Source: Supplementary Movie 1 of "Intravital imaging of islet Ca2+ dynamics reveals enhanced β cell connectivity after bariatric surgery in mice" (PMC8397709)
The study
The authors transplant reporter pancreatic islets into the anterior chamber of the eye of mice fed a high-fat, high-sugar diet, then image the same islets through the cornea before and after vertical sleeve gastrectomy (a weight-loss operation) or sham surgery, to follow β-cell calcium over time.

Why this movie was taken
It is one of the example recordings used to describe and categorise islet calcium activity. It appears to show an islet in a sham-group mouse at the week 0 baseline, before surgery; this is inferred from the figure order, as the file has no detailed caption. β cells express the calcium sensor GCaMP6f (Ins1Cre:GCaMPf; green, brighter when calcium rises). Single panel, spinning disk confocal, ×20 water-dipping objective, mouse under isoflurane, blood glucose about 12.5 mmol/L. Recordings were made at 3 frames per second; the frame interval of this 54-frame file is not stated. No clock or scale bar is visible. Focus was adjusted by hand to counteract movement.

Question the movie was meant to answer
Does β-cell calcium change during the recording, and if so, where in the islet and in what pattern?

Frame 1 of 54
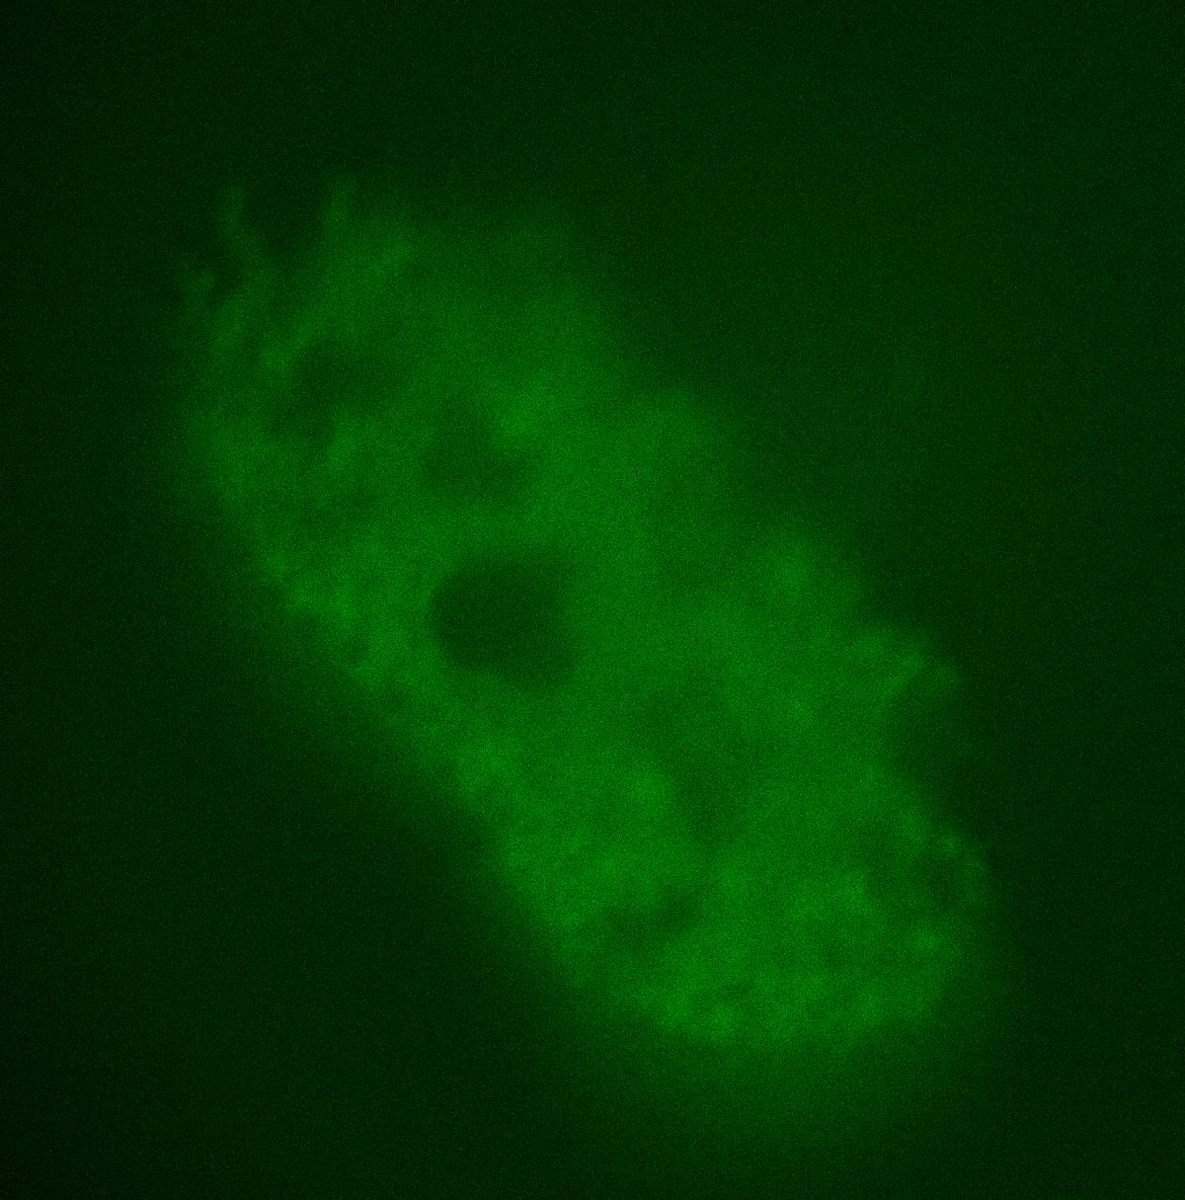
The islet is a transplanted micro-organ of mostly β cells, engrafted in the mouse's eye, where host vessels normally grow in and let it sense circulating glucose. In a β cell, glucose metabolism raises ATP, which closes KATP channels; the membrane depolarizes, voltage-gated calcium channels open, and the calcium entering triggers insulin release. Connexin36 gap junctions pass depolarization between neighbours, so in other islets calcium can rise as waves or in near synchrony. GCaMP6f reports that calcium here, and the recording asks whether it changes under a high-fat, high-sugar diet, and where.

At about 12.5 mmol/L, glucose is above the usual mouse β-cell threshold of roughly 7, so these cells should be stimulated, although isoflurane can dampen secretion. In this frame β cells across the elongated islet share a moderate, fairly even GCaMP signal, with no cell or region standing out as strongly active. One frame cannot say whether this is resting calcium, a sustained plateau or a moment between pulses, since brightness also depends on sensor expression and out-of-focus light. The rounded gap near the middle and the smaller dark patches lack reporter signal; they are probably vessels or non-β cells, though nothing labels either.

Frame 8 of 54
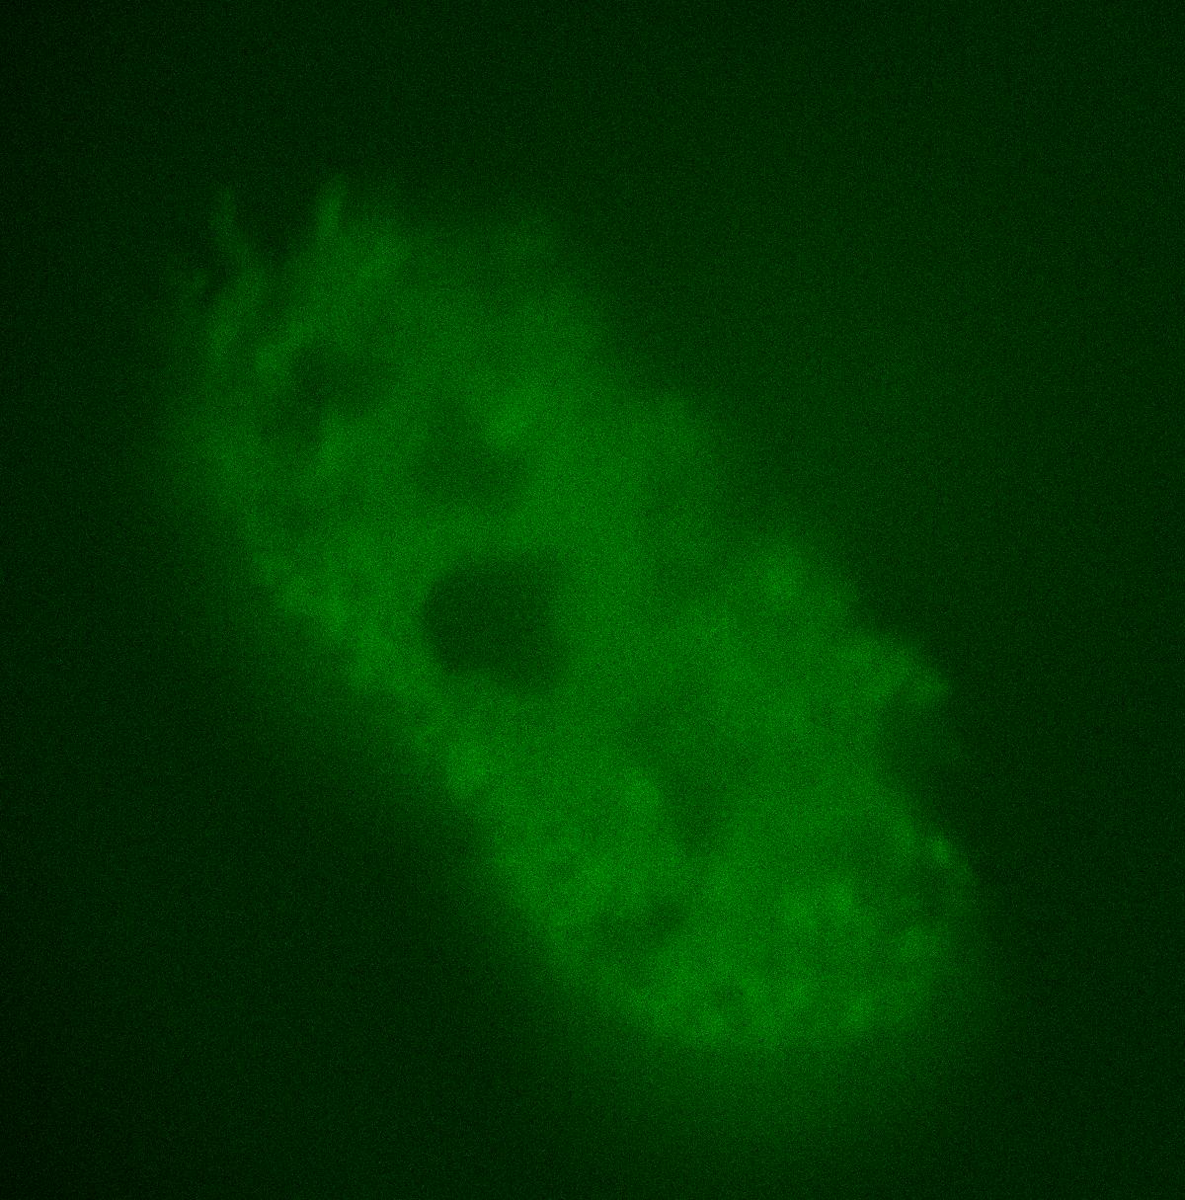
The β cells hold their calcium steady over this interval: no region brightens ahead of its neighbours, no wave crosses the islet, and the GCaMP signal stays about as even as in the first frame. A steady level at stimulating glucose could be a sustained plateau, with influx through voltage-gated channels balanced by calcium pumping, or quiet cells waiting between pulses; absolute brightness cannot separate these. With the frame interval unstated, the stretch may also be too short to catch slow oscillations, which in other mouse islets take minutes per cycle.

One small spot at the islet margin, beside the notch, brightens, fades and partly returns. It could be a single β cell or process with brief calcium rises, but the tissue shifts slightly over the same frames, so movement through focus explains it equally well. The dark gaps keep their shape and stay unlabelled, as expected of structural features rather than β cells with briefly low calcium.

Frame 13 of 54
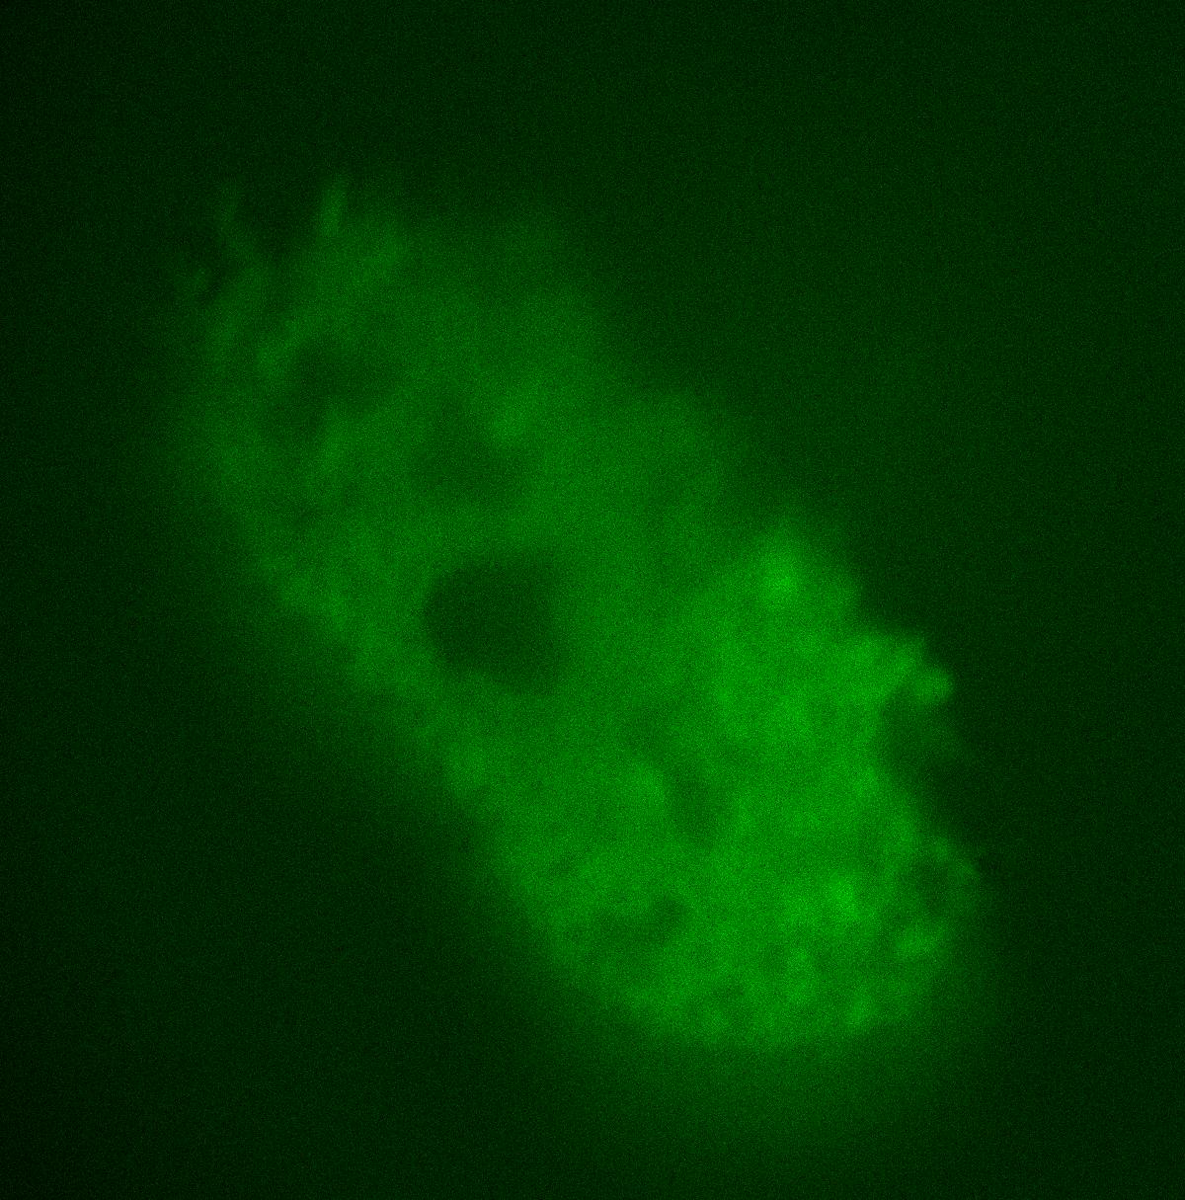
The β cells in one half of the islet have begun a calcium rise. A small group at the margin, on the side of the notch opposite the flickering spot, brightens first, in frames 11 and 12. By frame 13 GCaMP signal is up across the tissue behind it and into the rounded end of the islet, while β cells beyond the central gap stay near their earlier level. Focus drift is an unlikely cause, because the outline and gaps barely change.

A local start followed by a sudden regional rise fits the marginal cells reaching threshold first and depolarizing their neighbours through connexin36 junctions, which opens their calcium channels. That mechanism is a guess: a shared metabolic rhythm could also bring the cells up together, and the spread falls within one unstated frame interval. For this half, the earlier steady level now looks more like a pause between pulses than a maximal plateau.

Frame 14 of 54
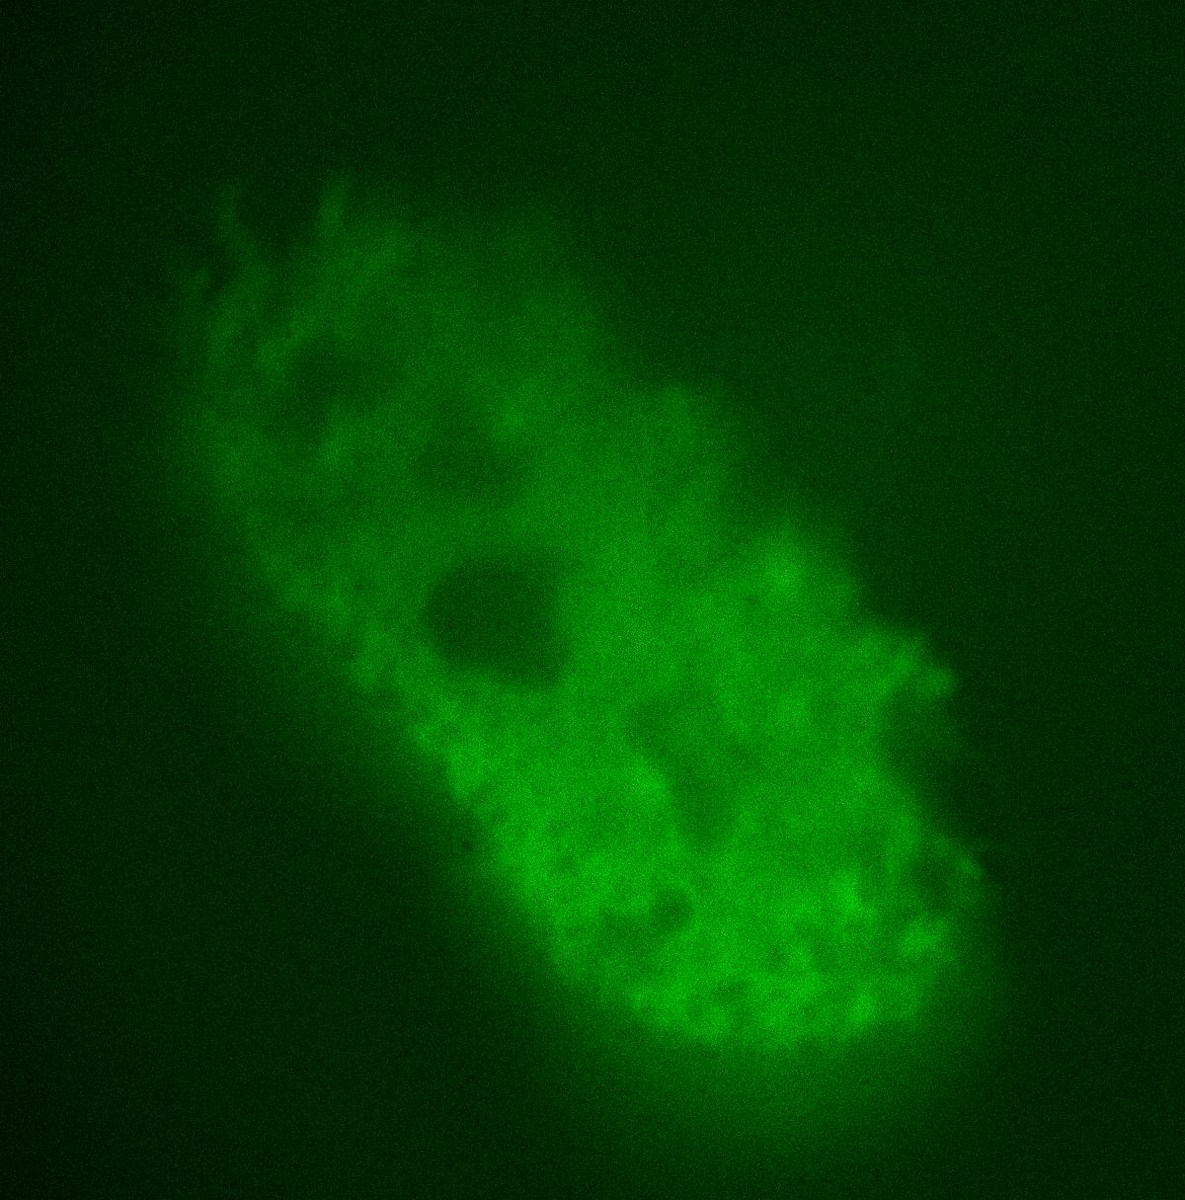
The calcium rise is travelling: β cells along the opposite long margin, which lagged in frame 13, now have strongly raised GCaMP signal, and the rounded end brightens further. The rise also reaches the tissue flanking the central gap, while β cells at the far end stay near their earlier level. The cells by the notch that rose earlier do not keep climbing, so the most active zone has shifted across the islet. Slightly crisper margins suggest a small focus change, but that would not produce this ordered advance.

The sequence strengthens the case for a wave, probably carried by depolarization passing through connexin36 junctions and opening calcium channels in each cell as it arrives. A metabolic rhythm with graded delays across the islet could look similar. Wave speed cannot be calculated without the frame interval and scale. Recruiting neighbours this way would help coordinate their insulin release, though secretion is not measured here. Why the far end lags is unclear: the front may simply not have reached it, or its cells may be less excitable or less well coupled.

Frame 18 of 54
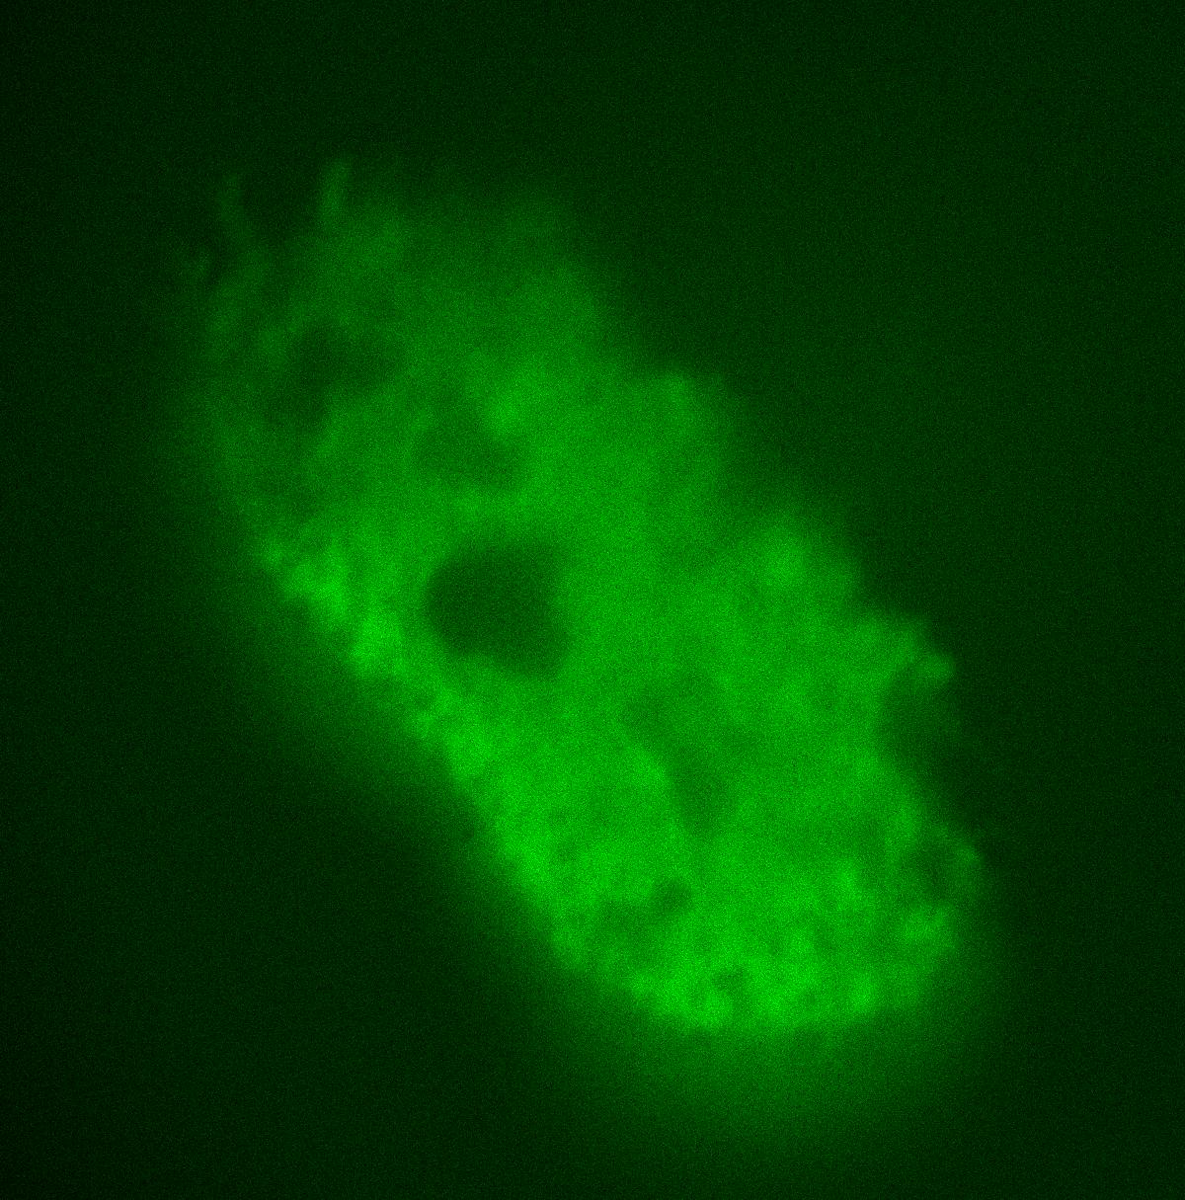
The calcium rise has now passed the central gap and recruited most of the islet. β cells on the margin beside the gap brighten in frames 15 and 16, then the tissue beyond it climbs more gradually through frame 18, reaching into the far end. So much of that end lagged because the front had not arrived, and its cells can respond; the outermost fringe stays dimmer, perhaps because it is less active, holds fewer β cells or lies out of focus.

The rounded end stays high while the far side catches up, so each cell's active phase outlasts the front's passage and most of the islet is elevated together. Probably the depolarization passed through gap junctions starts the rise, and repeated electrical firing with KATP channels largely closed then maintains calcium entry. The slower later spread could reflect weaker coupling or less excitable cells. The central gap stays dark as the rise passes around it, further evidence that it lacks reporter-bearing β cells.

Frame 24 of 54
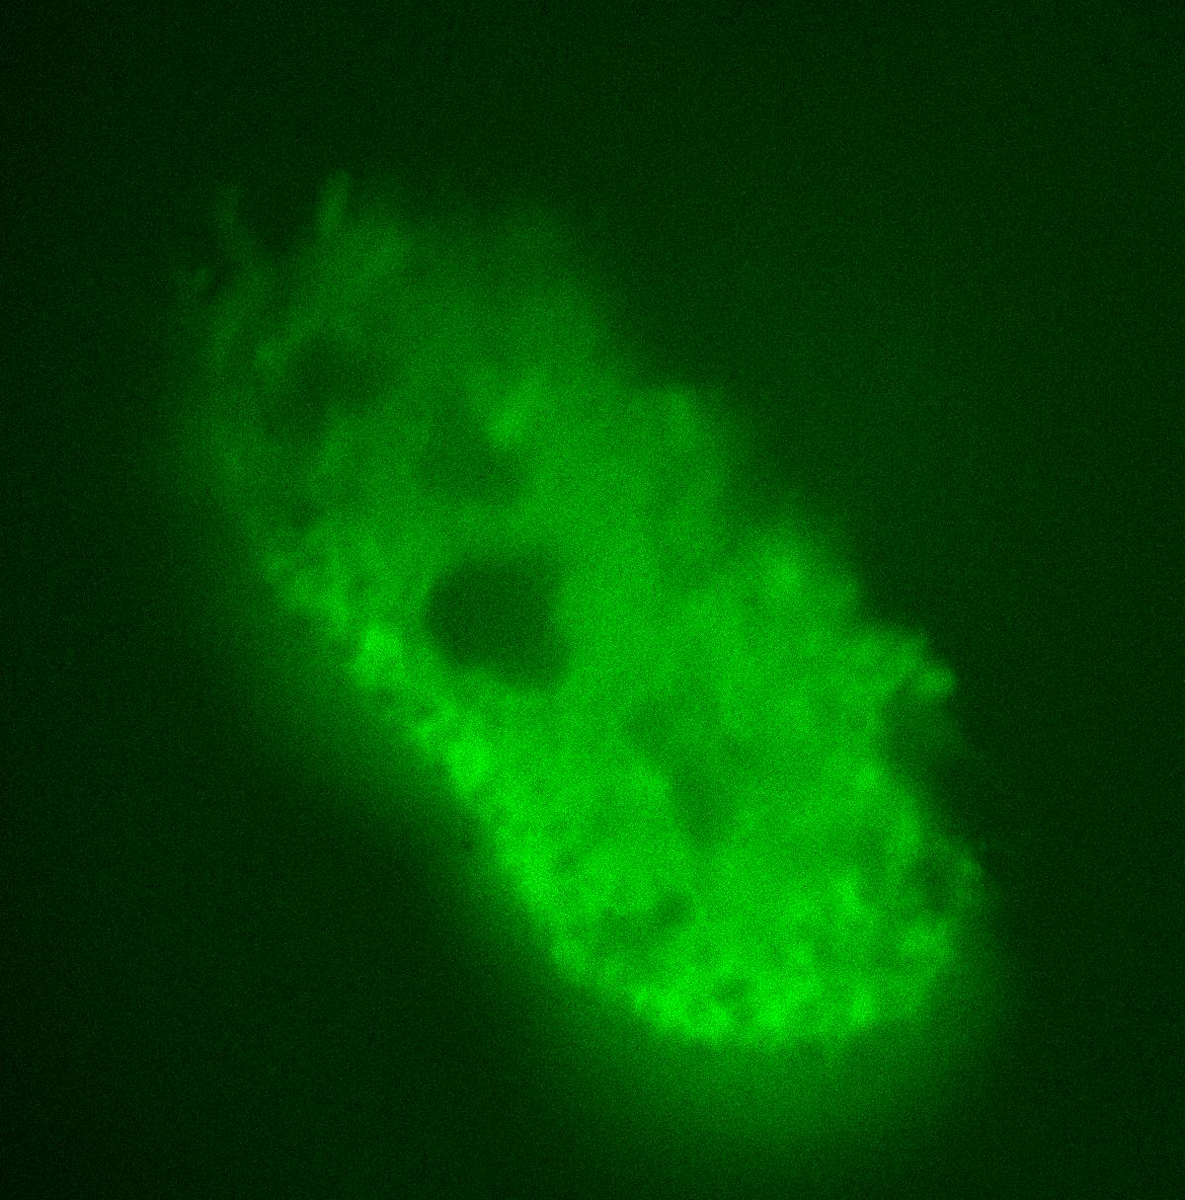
The β cells of the rounded half hold their active phase, while those beyond the central gap are only unsteadily active and begin to switch off. In the rounded half GCaMP signal creeps from roughly 60% to 75% above its opening level, with no new wave front. Calcium entry there is therefore keeping pace with, or slightly ahead of, removal by pumps in the plasma membrane and endoplasmic reticulum, probably because repeated firing continues while glucose metabolism keeps most KATP channels closed.

Beyond the gap, patches of β cells rise and fall out of step: the far tissue dips in frame 19 and reaches its highest level in frames 22 and 23, while the margin beside the gap fluctuates without settling. Calcium then drops at the outermost far end in frame 23 and in the tissue between it and the gap in frame 24, and the outermost part loses about half its rise. The opposite trend in the rounded half argues against focus or general dimming. These cells are probably firing intermittently near threshold, more weakly held together by coupling than the rounded half, and are now beginning to recover.

